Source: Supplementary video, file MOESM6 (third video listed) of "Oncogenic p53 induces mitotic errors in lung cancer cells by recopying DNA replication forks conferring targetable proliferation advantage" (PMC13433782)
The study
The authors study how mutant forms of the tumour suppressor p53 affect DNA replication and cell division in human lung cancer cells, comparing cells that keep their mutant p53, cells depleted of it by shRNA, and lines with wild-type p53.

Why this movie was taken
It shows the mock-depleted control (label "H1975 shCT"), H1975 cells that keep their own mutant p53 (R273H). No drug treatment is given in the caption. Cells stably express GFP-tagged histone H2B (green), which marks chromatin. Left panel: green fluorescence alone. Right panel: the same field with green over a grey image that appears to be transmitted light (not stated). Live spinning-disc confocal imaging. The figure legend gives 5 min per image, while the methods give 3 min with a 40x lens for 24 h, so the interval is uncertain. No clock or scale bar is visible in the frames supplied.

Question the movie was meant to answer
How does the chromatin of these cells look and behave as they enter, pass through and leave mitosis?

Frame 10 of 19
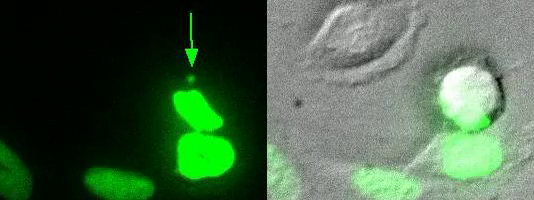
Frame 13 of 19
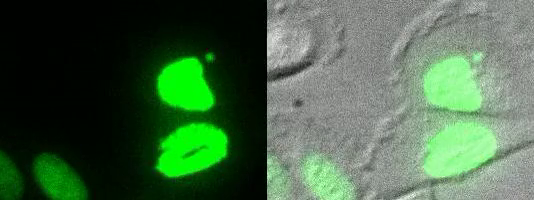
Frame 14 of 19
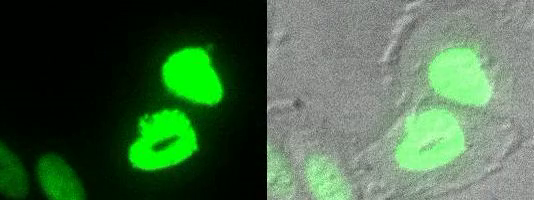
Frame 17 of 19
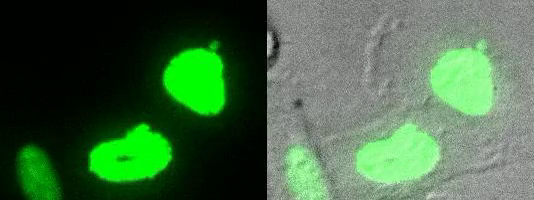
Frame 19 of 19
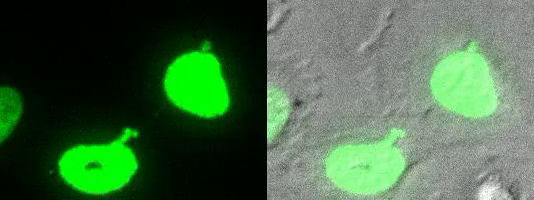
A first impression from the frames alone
The protrusion stays almost in place while its nucleus migrates away, as if tethered outside the nucleus. Seen: the tongue at frame 12, ragged lobe at 14-15, knob at 16-17 and forked stalk at 18-19 look like one feature. From frame 14 to 19 the lower nucleus moves roughly one nuclear length away, while the protrusion shifts much less. It passes from the trailing side of the nucleus, across the top, to the corner facing the sister. By eye its bearing changes by about 70 degrees, whereas the internal slit turns only about 25 degrees, so rigid nuclear rotation does not explain it. It lengthens as the gap widens and ends pointing close to the sister. Inference: a chromatin bridge or another fixed anchor holds this patch of nucleus while the rest is carried off, drawing it into a stalk. This is a stronger argument for tension than the near-background streak. Weak point: the link between the frame 12 tongue and the frame 14 lobe is uncertain, because the feature is only a notch at frame 13.

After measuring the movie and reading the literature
Nuclear stalk swings toward sister, cause unproven
In one lung cancer cell after division, a chromatin knob on one daughter nucleus swings round to face its sister and becomes a short stalk, but a longer copy of the same recording shows the stalk then travelling with its nucleus without stretching, so a tether is not shown.

The tests that would prove a tether (cutting and recoil, membrane or actin markers, z-stacks) cannot be run on these files, and the search for a thread was inconclusive. What follows concerns one nucleus in one cell.

The lower daughter nucleus of this H1975 cell carries a ragged chromatin protrusion. Between frames 14 and 19 the nucleus moves 71 px while the protrusion tip ends 13 px from its start, with drift excluded by a fixed speck. Its bearing turns 95 degrees against 20-30 for the slit inside the nucleus, and it converges on the sister direction from 72 degrees away to 3. Rigid in-plane rotation cannot do this. But the tip wanders over about 55 px, is almost flat at frame 16, becomes a 17 px stalk only at frame 19, and cannot be linked to the frame 12 tongue.

MOESM10, labelled shCT + DMSO, is the same recording in a wider view, continuing after this movie stops. A taut tether predicts a longer stalk, or a snap back, as the cells part. The gap goes from 48 to 104 px, after a brief narrowing, yet the stalk never exceeds its frame 19 length and its tip travels with the nucleus. Against a clean release, it still points within 15 degrees of the sister in all 10 segmented frames. The record therefore does not settle whether it was ever held.

In H1048 shCT (MOESM4, one division), one nucleus is drawn to a point facing its sister and a thread spans the gap by eye. The measured thread stands above both sides at frames 27 and 28 only (43 against 19 and 9; 23 against 16 and 19), not at 25, 26 or 29; the point then shortens (reach 31 to 26 px). It may show bridge tension and loss, but is a single low-resolution case. No such stalk was seen by eye in the shp53, H460 and A549 movies opened, too few divisions to claim dependence on mutant p53.

A micronucleus beside the upper nucleus slides roughly 100 degrees around its edge with no visible sister tether, though it was undetected in 3 of 11 sampled frames. Movement around a nuclear edge is thus not by itself a sign of tethering. The thread search beat all controls in 1 of 8 frames and missed injected lines.

An early attachment of a bridge remnant (about 0.45) and an unattached bud on a rolling, reshaping nucleus (about 0.38) are close to even. Bridge tension, stubs and bridge-derived buds are known. The paper shows this cell to the tongue stage in Fig 7A without discussing the protrusion in the passages read.

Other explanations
1. Unattached nuclear bud or lobe on a nucleus that rolls in 3D or reshapes (about 0.38). For: the nucleus goes from tall and lobed to a flat ellipse; the slit shortens from 30 to 8 px and moves off centre; the tip wanders. A micronucleus beside the upper nucleus goes from bearing 49 to about 159-167 degrees (MOESM10 frames 25-43) while that outline turns about 15-25 degrees, with no visible sister tether. Limits of that control: no peak in 3 of 11 sampled frames, two weak peaks at frame 35, bearing not monotone (72 then 53), and a micronucleus is a separate body. Against: convergence on the sister, though over six frames in one nucleus.
2. Anchor to cytoskeleton or cortex, not the sister (about 0.12). The sister nucleus hardly moves, so fixed to the dish and fixed to the sister cannot be told apart.
3. Successive different protrusions in frames 14-19 (about 0.05); the near-flat frame 16 leaves this open.
4. Drift or splice artefact (<0.01): checks.

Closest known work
Nearest: PMC12528419 (opened, passages): nuclei joined by chromatin bridges are under LINC- and actin-dependent tension, elongate along the bridge and lose deformation when it breaks. Same: nuclear deformation directed at the sister. Differs: verified bridges and markers; here no verified bridge.
PMC7347108 (opened, passages): interphase bridges extend with migration, break by actomyosin force and leave stubs. Same: a lasting stub-like feature. Differs: GFP-BAF shows the bridge.
PMC2851613 (opened, passages): HeLa H2B-GFP under replication stress; nuclear buds form from bridges or during interphase, so both leading readings are known kinds.
PMC8505897 (opened, passages): bridges break in mitosis and ends retract.
PMC3206950 (abstract only): micronuclei on a chromatin stalk entrapped in blebs.
Left as new: only the measured swing of one protrusion around one nucleus until it faces the sister, which I did not find in the passages read.

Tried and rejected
Drift. Rigid in-plane rotation as sole cause of frames 14-19 (95 against 20-30 degrees). MOESM10 as an independent repeat: same footage. Continued stretching after the movie ends: not seen. Thread detection: 1 of 8 frames above all controls and insensitive to injected lines, so neither proof nor disproof; an earlier version of the script returned no output. Dependence on mutant p53: too few divisions to test.

